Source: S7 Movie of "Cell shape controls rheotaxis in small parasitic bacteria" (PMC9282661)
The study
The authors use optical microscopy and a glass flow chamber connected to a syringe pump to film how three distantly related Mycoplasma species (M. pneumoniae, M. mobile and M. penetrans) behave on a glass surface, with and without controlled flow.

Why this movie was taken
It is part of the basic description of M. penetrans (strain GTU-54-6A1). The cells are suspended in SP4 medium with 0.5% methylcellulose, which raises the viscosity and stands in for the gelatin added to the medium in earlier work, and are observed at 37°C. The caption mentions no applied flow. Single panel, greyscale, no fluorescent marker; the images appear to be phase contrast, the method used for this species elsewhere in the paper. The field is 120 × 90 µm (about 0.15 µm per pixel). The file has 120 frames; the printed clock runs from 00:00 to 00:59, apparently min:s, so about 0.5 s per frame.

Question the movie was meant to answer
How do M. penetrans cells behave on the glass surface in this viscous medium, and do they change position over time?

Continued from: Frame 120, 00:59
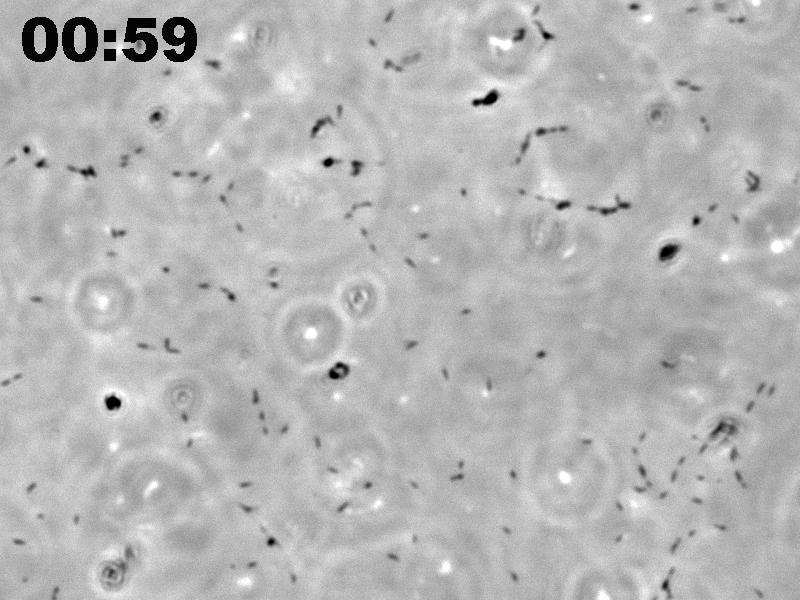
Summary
*M. penetrans* is a wall-less parasite with a flask-like body and tip structure (PMC11955645), thought from other work to grip surfaces with that pole. Here, single rods glide on glass without visible external drive, typically at about 2 µm/s and up to 3 µm/s. By 00:04 neighbours were travelling on independent headings, and nearly all curved clockwise as imaged: of 150 longer path segments followed, some from the same cells, 132 turned clockwise and only 6 counterclockwise. At least two cells circled tracks about 3 µm wide for most of the minute and another turned almost on the spot, while others made wide arcs or ran nearly straight. Handedness was therefore steadier than radius. An off-axis pull is probably responsible.

Curving paths kept bringing cells together. Some encounters broke up within a second, while other newcomers stopped at established groups. Holding was reversible: cells left partners at 00:19, and a cell fixed since the start closed onto its partner at 00:31. A compact body drifted in out of focus, sharpened and began gliding at about 00:26, slowed at a clump by 00:40, and opened into several cells there by about 00:42. Many chains and clumps stayed fixed throughout. Gliding had not visibly faded at 00:59, so the population combined steady propulsion with variable, reversible adhesion.

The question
Yes, many cells change position; others stay put. Comparing 00:00 with 00:14, 00:31, 00:45 and 00:59, free rods are redistributed, while the C-shaped group's lower chain and several clumps keep their places, which also rules out stage movement. The intervals 00:00–00:09 and 00:23–00:27 best show opposed, curved paths at up to about 3 µm/s. Suspended bodies do drift slowly, mostly in one shared direction, by roughly 2–12 µm over the minute, but this is about tenfold slower or more.

The movie answers the behavioural question clearly. It answers mechanism only partly: the leading pole and motor are unresolved, the moving fraction was not counted, and no medium without methylcellulose is shown for comparison.

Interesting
1. Gliding cells share a clockwise bias, but radius differs between cells. The machinery or cell body may be structurally chiral, with attachment angle setting curvature. Exceptions are informative: a rod with a small companion circled it counterclockwise in the first 5 s, and a rod with no visible companion turned counterclockwise at 00:23–00:27. I am sure of the bias in this field, less so of its cause. Track many cells with known viewing orientation, then relate curvature to body bend, attached material and a labelled terminal structure.

2. Spaced, end-to-end lines lengthen through arrivals, as below the lower-right ringed body between 00:14 and 00:59. Newcomers may adhere pole to pole, or follow thin links or deposited material. Growth is visible, but the cause is a guess. Label two populations to separate recruitment from division, and look for links by electron microscopy.

3. Groups both capture and release cells, some rods appear to pass through a clump within seconds, and one compact moving body opened after contact. Motor pull may compete with adhesion, limiting aggregate size while letting cells spread. I am moderately confident of the turnover, but unsure of its function. Measure contact lifetimes in wild-type cells, non-gliding mutants and cells on glass of differing adhesiveness.

